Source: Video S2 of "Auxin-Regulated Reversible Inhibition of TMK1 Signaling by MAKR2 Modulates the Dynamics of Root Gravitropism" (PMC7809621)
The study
The authors examine MAKR2, a previously uncharacterised plant protein, in the gravity response of Arabidopsis thaliana roots. They alter its level and follow root bending and PIN2, a carrier that exports the hormone auxin from cells.

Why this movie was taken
It compares a wild-type root (top, labelled WT) with a root of the amiMAKR2.1 line (bottom), in which an artificial microRNA lowers MAKR2 expression. Both carry PIN2prom::PIN2-GFP, so fluorescence reports PIN2 abundance; the paper describes it in root epidermis and cortex. Seedlings were 5 days old. The plate was turned by 90°, and at 0 min the roots lie roughly horizontal with tips to the left. GFP is shown in pseudocolour (dark purple low, orange to white high, judging from the frames). Imaging used a vertically mounted fluorescence stereomicroscope; the methods give one image every 5 min for 6 h. The printed clock runs from 0 to 360 min. No scale bar is visible in the frames supplied.

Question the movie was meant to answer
How do root orientation and the PIN2-GFP signal on the upper and lower sides of each root behave over time after the turn, and do the two genotypes differ?

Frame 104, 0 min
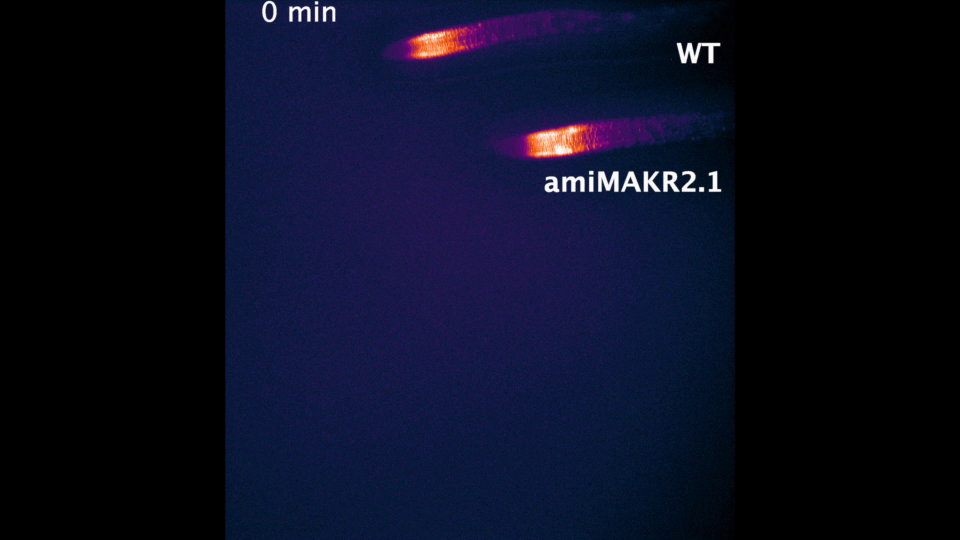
Two Arabidopsis roots have just lost their vertical alignment, and neither has yet bent in response. From other work, dense starch-filled statoliths in the columella cells of the root cap settle onto the new lower side, and the cap's PIN carriers redirect auxin that way. PIN2, in the outer tissues, then carries this auxin shootward from the tip to the elongation zone. There, high auxin slows cell expansion along the lower flank, so the faster-growing upper flank turns the tip down. PIN2 itself usually becomes asymmetric for a while, with more retained below; this is commonly thought to reinforce the auxin difference, although modelling suggests it could instead damp it (PMC6892858). The experiment asks whether lowering MAKR2 changes the timing or extent of this loop.

At 0 min both roots lie nearly horizontal, with WT about 11° and amiMAKR2.1 about 7° below it. PIN2-GFP is strongest in a band just behind the dim cap, probably the meristem and transition zone, and fades through the older, elongating tissue. In WT, both flanks are bright around a dimmer middle, as expected for a carrier in epidermis and cortex, the upper one slightly the brighter. The amiMAKR2.1 band is somewhat brighter, with a bright patch toward the rear of its lower flank but no overall bias. Little of either band reaches the display ceiling, so flank comparison is possible, though one root per genotype makes this only a baseline.

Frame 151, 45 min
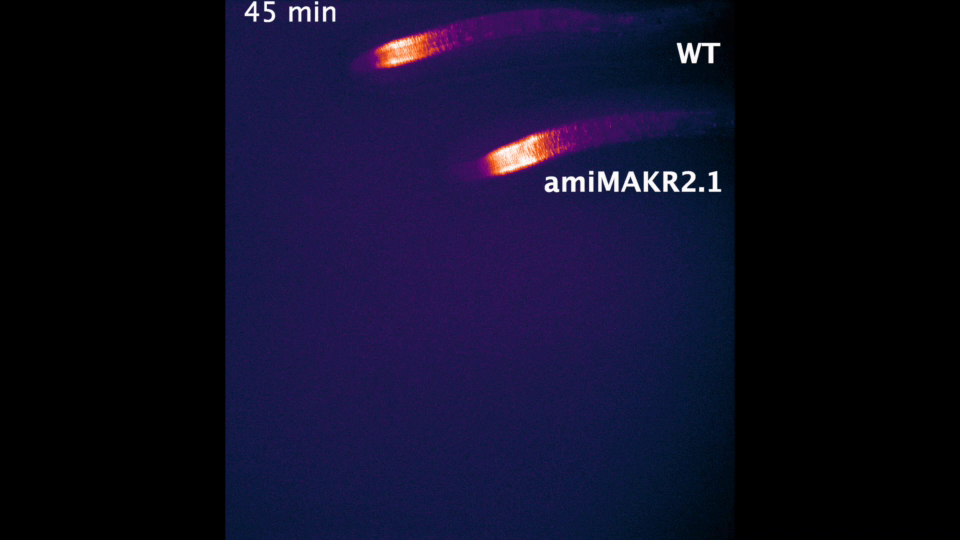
Both roots keep elongating and both have begun to bend, amiMAKR2.1 sooner and faster. Its PIN2-rich band tilts from about 7° to 19° below horizontal, already turning within the first 10 min. The WT band barely moves for about 15 min and then tilts from about 11° to 17°. amiMAKR2.1 therefore overtakes WT at about 30 min, having started shallower. The WT tip advances almost as far, so slower growth alone does not explain its smaller turn. In amiMAKR2.1 the curve forms just behind the band, where PIN2-GFP dims and cells are probably elongating. There the upper flank must be outgrowing the lower one, probably because auxin from the cap is already restraining lower-side expansion.

PIN2-GFP gains no lower-side bias in either root. WT still leans slightly toward its upper flank, and in amiMAKR2.1 the two flanks are nearly equal. Some of each amiMAKR2.1 flank is near the display ceiling, but not enough to conceal a large difference. Bending can therefore begin without lower-side PIN2 enrichment at this resolution. Lowering MAKR2 may speed the early response, but root-to-root variation remains possible.

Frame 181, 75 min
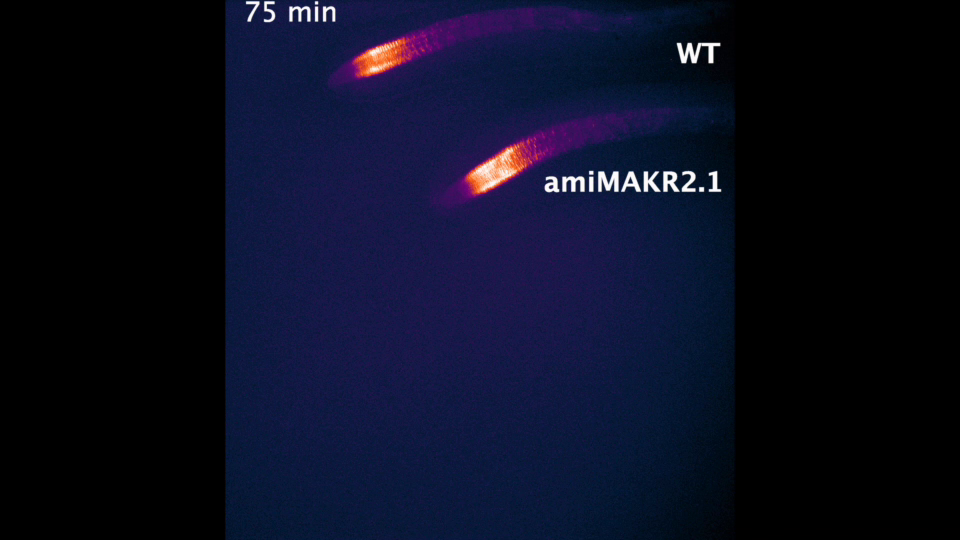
Both roots are bending, and amiMAKR2.1 turns about twice as fast, so its lead grows. The WT PIN2-rich band steepens gradually from roughly 17° to 23° below horizontal, and the amiMAKR2.1 band from about 19° to 30°. Each root curves through the dimmer tissue behind its band, where upper-flank cells must be elongating more than lower ones, presumably because auxin restrains the lower side. The amiMAKR2.1 tip advances only about a fifth farther, so the difference is mainly one of differential growth rather than overall elongation.

PIN2-GFP still shows no secure upper-lower asymmetry. WT has a continuous bright lower flank, but its upper flank is equally bright, the slight upper lean seen at the start having almost gone. The amiMAKR2.1 band is evenly bright on both flanks, and brightness across the whole field fluctuates, so its slight dimming need not mean PIN2 loss. An auxin difference too small to alter visible PIN2 abundance could be driving the bend, but this reporter cannot show it.

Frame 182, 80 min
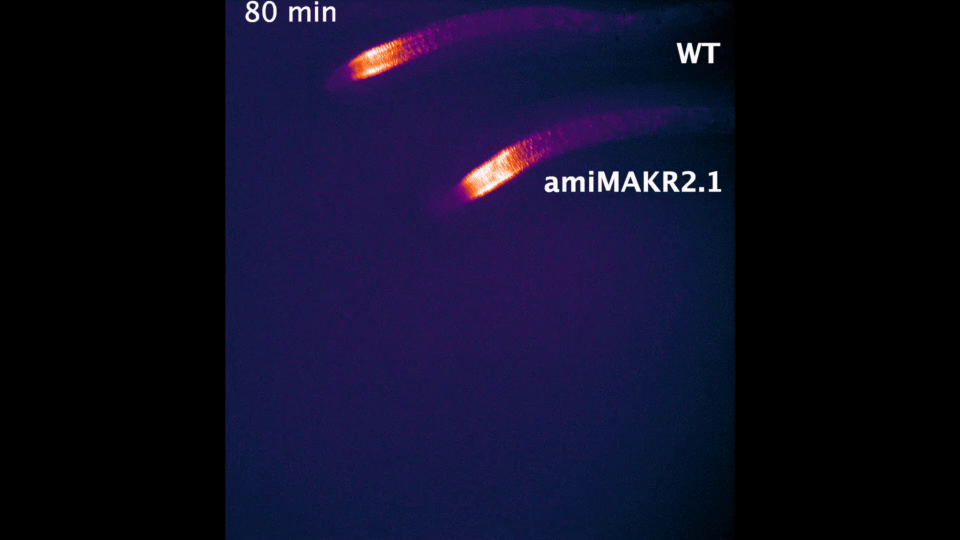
Both roots keep turning at the pace already set, WT by about 1° and amiMAKR2.1 by nearly 2° in these 5 minutes. Each tip advances a similar short distance roughly along its own axis, so the amiMAKR2.1 tip drops more steeply mainly because it is already more tilted. Such small, steady steps fit a bend built up gradually by slight growth differences between the flanks.

Just behind each PIN2-rich band, the signal breaks into fine stripes across the root, wider apart toward older tissue. These are probably PIN2 at the end walls of epidermal and cortical cells, spreading apart and fading as the cells elongate, in the region where the curve forms.

The amiMAKR2.1 band is brighter again, but the background has risen too, so neither this nor the earlier dimming is good evidence for changing PIN2 abundance. Neither root shows a new upper-lower difference, and WT still has both flanks bright.

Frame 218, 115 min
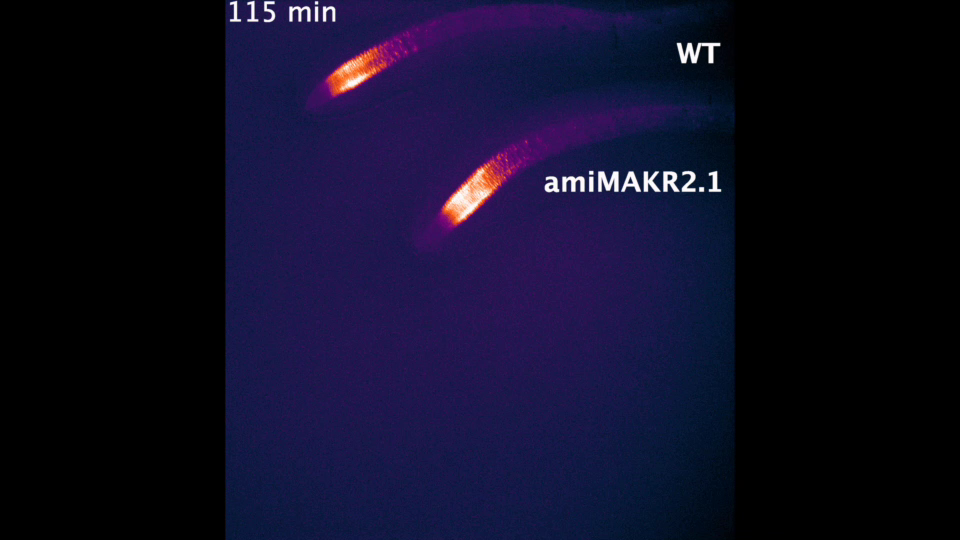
Both roots keep bending, and amiMAKR2.1 extends its lead. Its PIN2-rich band steepens from about 32° to 45° below horizontal, while the WT band goes from roughly 24° to 33°. Rotation is gradual in both, and the curve remains in the dimmer, striped tissue behind each band. There the upper flank must still be outgrowing the lower, presumably under continuing auxin restraint below. The amiMAKR2.1 tip also moves somewhat farther, partly because the stronger bend swings it downward.

In WT, PIN2-GFP now develops a clear lower-side bias, building from about 90 min. The upper flank dims while the lower one brightens. Opposite changes on the two flanks cannot come from whole-field brightness, so this fits PIN2 removal from upper cells together with retention or accumulation below, although slight root rolling could contribute. In other work a lower-side PIN2 gradient is likewise visible 90 min after the turn (PMC6892858). Here it appears after bending began, so it cannot have started the bend. amiMAKR2.1 shows no matching bias: its flanks stay equal, and although about a fifth of each is near the display ceiling, a difference as large as that in WT should still be visible.

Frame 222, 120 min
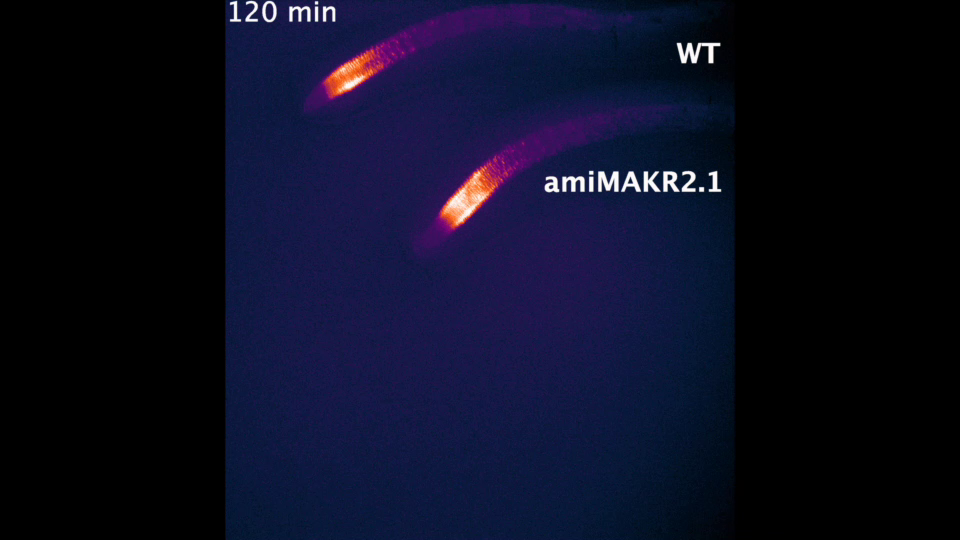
Both roots keep elongating and turning slowly, each adding about 1° in these 5 minutes as the tips advance slightly along the slopes they already have. amiMAKR2.1 keeps its lead of about 13° without visibly widening it over so short a step.

The lower-side PIN2-GFP bias in WT persists: the brightest signal stays in a streak along the lower flank of the band, while the upper flank is weaker but still clearly labelled. This persistence makes a one-frame fluctuation less likely and fits gradual PIN2 loss from upper cells with retention below, although root rolling remains possible. The asymmetry is partial, so upper cells probably still export auxin.

In amiMAKR2.1, the middle of the band is less saturated, so each bright flank is easier to see, and the two are about equally bright. With less than a tenth of each flank now near the display ceiling, an asymmetry like that in WT would show, so this root has bent further without one. The background dims at the same time, so the dimmer band need not mean PIN2 loss.

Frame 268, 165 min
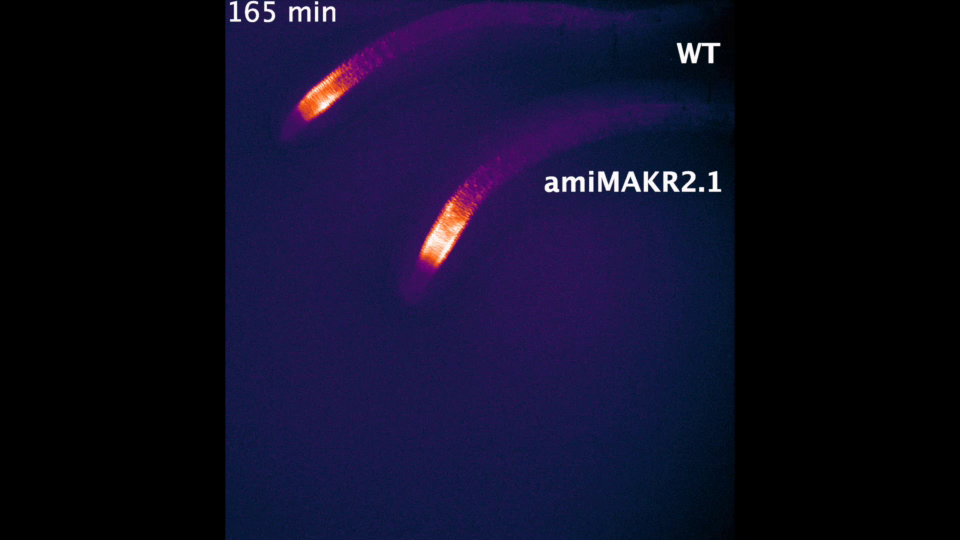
Both roots are still bending, and amiMAKR2.1 widens its lead from about 13° to 19°. Its PIN2-rich band steepens gradually from about 46° to 60° below horizontal, and the WT band from about 33° to 41°. The younger, striped tissue behind each band keeps curving, so upper-flank cells there must still be outgrowing lower ones. The amiMAKR2.1 tip also travels about a quarter farther, so faster overall elongation may now contribute alongside its larger swing. It turns slightly more slowly than before, which may be early weakening of the gravity stimulus as the root steepens.

The WT lower-side PIN2-GFP bias peaks at about 120-135 min and then starts to shrink, mainly because the bright lower streak dims; the upper flank remains weak but labelled. Lower cells therefore seem to be losing their extra PIN2 while WT is still turning. In other work, long exposure to high auxin sends PIN2 to the vacuole for degradation (PMC7601833), which could explain this, though auxin is not measured here. In amiMAKR2.1, PIN2 is brightest across the tipward part of the band and equal on both flanks. Only about a tenth to a seventh of each flank is near the display ceiling, so its stronger bend has no PIN2 asymmetry approaching that of WT.

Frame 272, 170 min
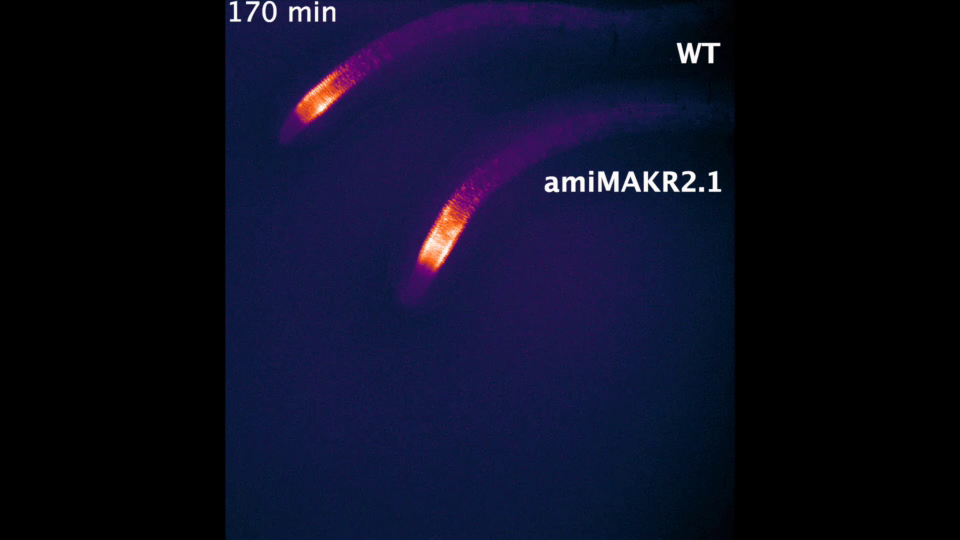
Both roots keep elongating and each adds about 1° of bend in these 5 minutes. Each PIN2-rich band moves a short, similar distance roughly along its existing slope, with amiMAKR2.1 still about 19° steeper. The farther tip travel of amiMAKR2.1 noted at 165 min is not evident over this short step, so it remains uncertain whether that root elongates faster overall. The bends already built into the tissue behind each band persist, as expected when unequal cell elongation has fixed the curve into the walls.

WT keeps its reduced, partial PIN2-GFP asymmetry, brightest along the lower flank with the upper still labelled, which suggests that PIN2 turnover still differs between the flanks. In amiMAKR2.1 the peak stays in the tipward part of the band and spans both flanks evenly. Signal and background dim together across the field, so this probably reflects reduced saturation and is not evidence of new PIN2 loss.

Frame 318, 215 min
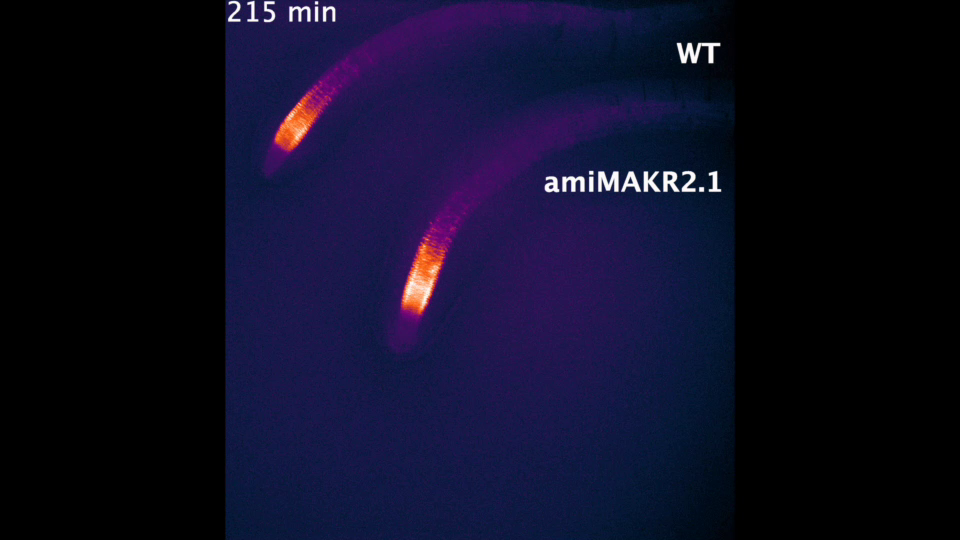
Both roots keep turning toward gravity, but WT now turns faster and begins to close the gap. Its PIN2-rich band steepens from about 43° to 55° below horizontal, its quickest turning so far, while amiMAKR2.1 goes from about 61° to 72°. The lead of amiMAKR2.1 falls from about 19° to 16°. amiMAKR2.1 turns more slowly than it did between 120 and 165 min, probably because the gravity stimulus weakens as the root nears vertical. Its tip still travels about a third farther than WT despite rotating less, so bending alone no longer explains the difference and faster elongation becomes more likely.

In WT, the bright lower PIN2-GFP streak fades gradually over this interval, and by 215 min only a slight lower lean remains. The upper flank changes little, so the bias disappears through loss of the extra lower signal. amiMAKR2.1 stays bright, so a field-wide brightness change is an unlikely cause. Lower cells may be degrading PIN2 after prolonged auxin exposure, although rolling or focus could contribute. WT turns fastest while its visible bias fades, so bending rate does not simply follow PIN2 asymmetry. The amiMAKR2.1 peak remains tipward and even between flanks.

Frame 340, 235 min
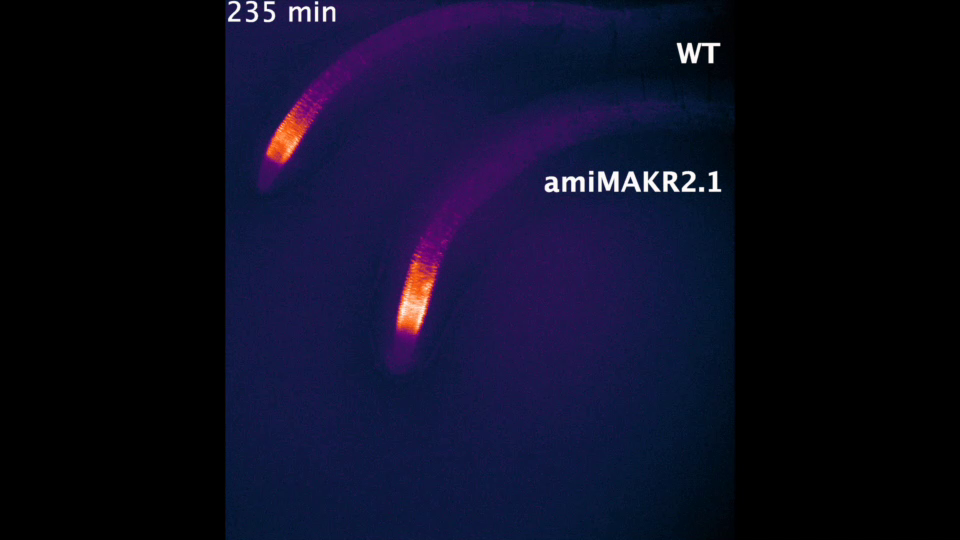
Both roots keep turning toward gravity, but amiMAKR2.1 is now slowing as it nears vertical. Its PIN2-rich band steepens only from about 71° to 75° below horizontal, while WT goes from roughly 54° to 60°. The lead therefore holds or narrows slightly, though a difference of a few degrees is close to measurement error. In other work, the gravity stimulus falls as a root approaches vertical, so the auxin difference in amiMAKR2.1 is probably weakening and its two flanks are elongating more equally. Its tip still travels about a quarter or more farther than WT despite turning no more, which strengthens the case that this root elongates faster.

WT PIN2-GFP stays fairly even across the band, and the lower streak does not return, so the loss of asymmetry was not a brief fluctuation. WT nevertheless continues to bend, so a strong visible PIN2 bias is not needed to sustain turning. In amiMAKR2.1, PIN2 remains brightest tipward with both flanks labelled.

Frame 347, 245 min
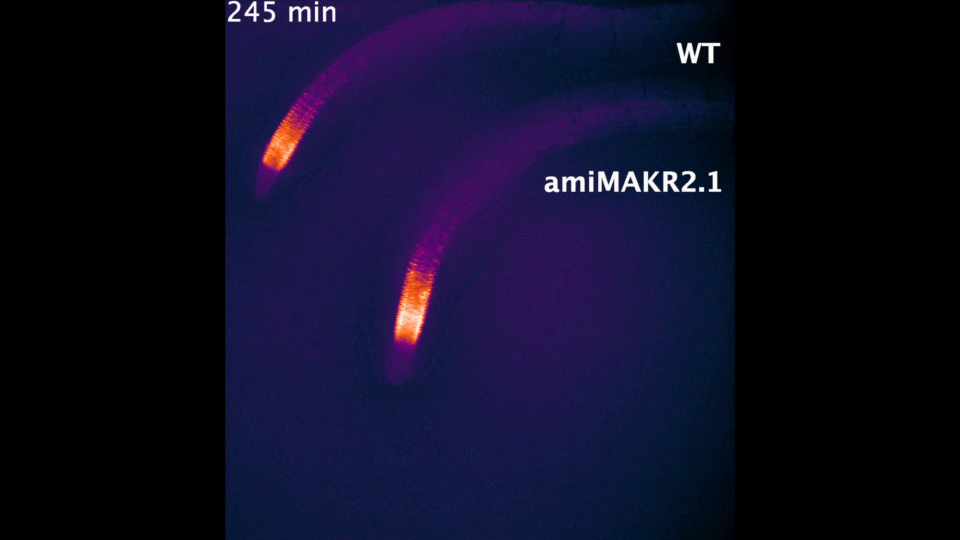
Both roots keep elongating and still turn slowly, each steepening by about 2° over these 10 minutes. The WT PIN2-rich band goes from about 60° to 62° below horizontal and the amiMAKR2.1 band from about 75° to 77°, so the lead holds near 15°. The upper flank must still be outgrowing the lower in both. The amiMAKR2.1 band again advances farther than the WT band, in line with faster elongation, although over so short a step the margin is uncertain.

The older curved tissue hardly moves while each band travels forward with its tip at nearly constant length. Cells are therefore probably passing out of the PIN2-rich zone as they elongate, spacing out their striped end-wall signal, while new cells from the meristem replace them.

WT PIN2-GFP remains fairly even between flanks. In amiMAKR2.1 it still peaks tipward across the root's width and equally on both flanks. Its band no longer reaches the display ceiling, so this evenness is not an effect of saturation.

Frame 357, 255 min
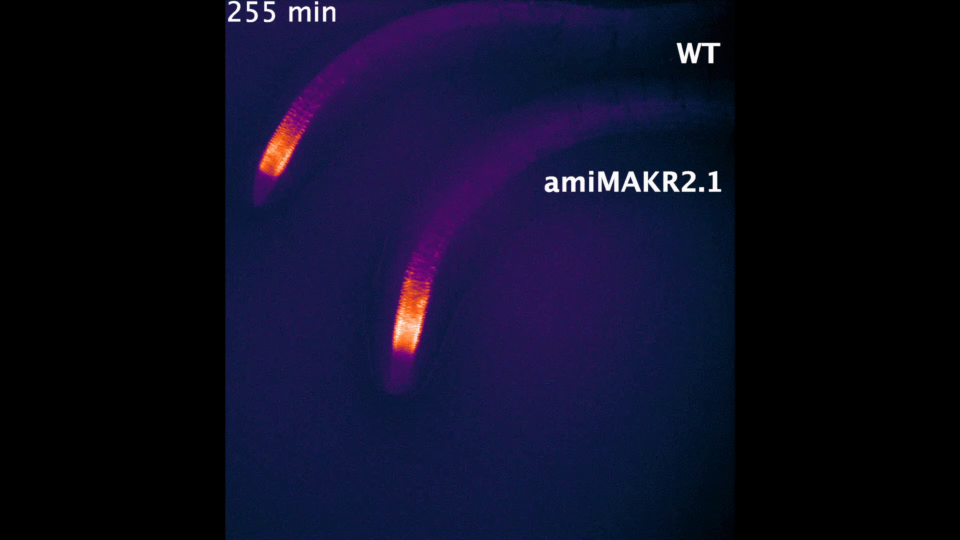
Both roots keep elongating and turning slowly, WT now at least as fast as amiMAKR2.1. The WT PIN2-rich band steepens from about 62° to 63° below horizontal and amiMAKR2.1 from about 77° to 78°. Slower turning is expected in amiMAKR2.1 near vertical. WT is also turning less quickly than it did while fading through 45-55°, but it has not stopped, so its flanks are still growing unequally.

The amiMAKR2.1 band advances about a third farther than the WT band, almost straight down, while WT moves along its shallower slope. Because amiMAKR2.1 rotates no more than WT, a swinging tip cannot account for this margin, which supports faster elongation in this one root.

PIN2-GFP remains fairly even between the WT flanks and peaks tipward in amiMAKR2.1, with no secure upper-lower difference, so PIN2 abundance shows no new asymmetry in either root.

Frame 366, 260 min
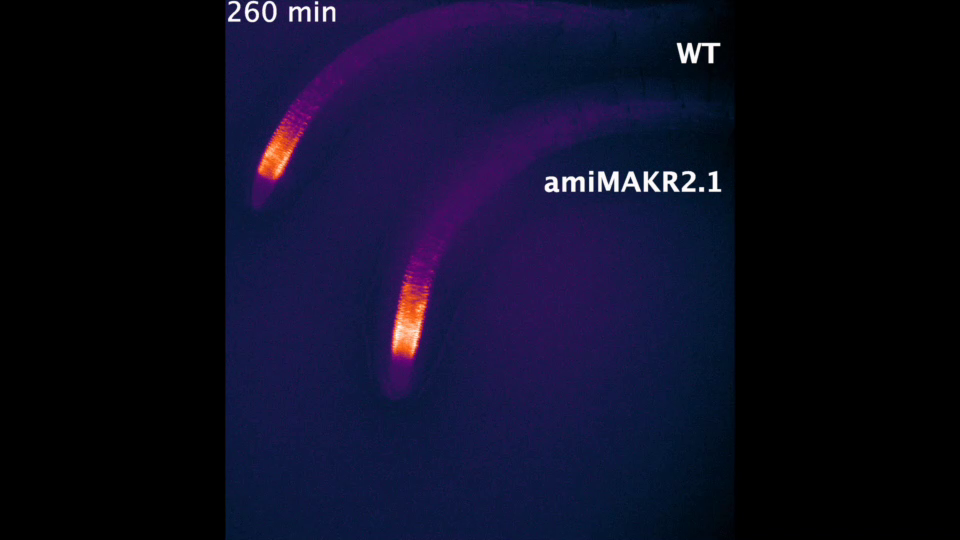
Both roots mainly elongate over these 5 minutes, and each adds about 1° of bend, WT reaching about 64° and amiMAKR2.1 about 79° below horizontal. amiMAKR2.1 again advances slightly farther, but the margin over one step is tiny.

WT is turning steadily but more slowly than it did between 170 and 215 min. In other work on Arabidopsis, the lateral auxin difference disappears once the tip is about 50° from vertical, and the rest of the bend must proceed without it (PMC7601833). WT crossed that angle at about 160 min, as its lower-side PIN2 bias was shrinking, so its later, slower turning would fit a residual response, but auxin is not measured here.

Neither root regains a secure upper-lower PIN2-GFP difference. WT leans at most faintly toward its lower flank, within ordinary fluctuation, and amiMAKR2.1 still peaks tipward.

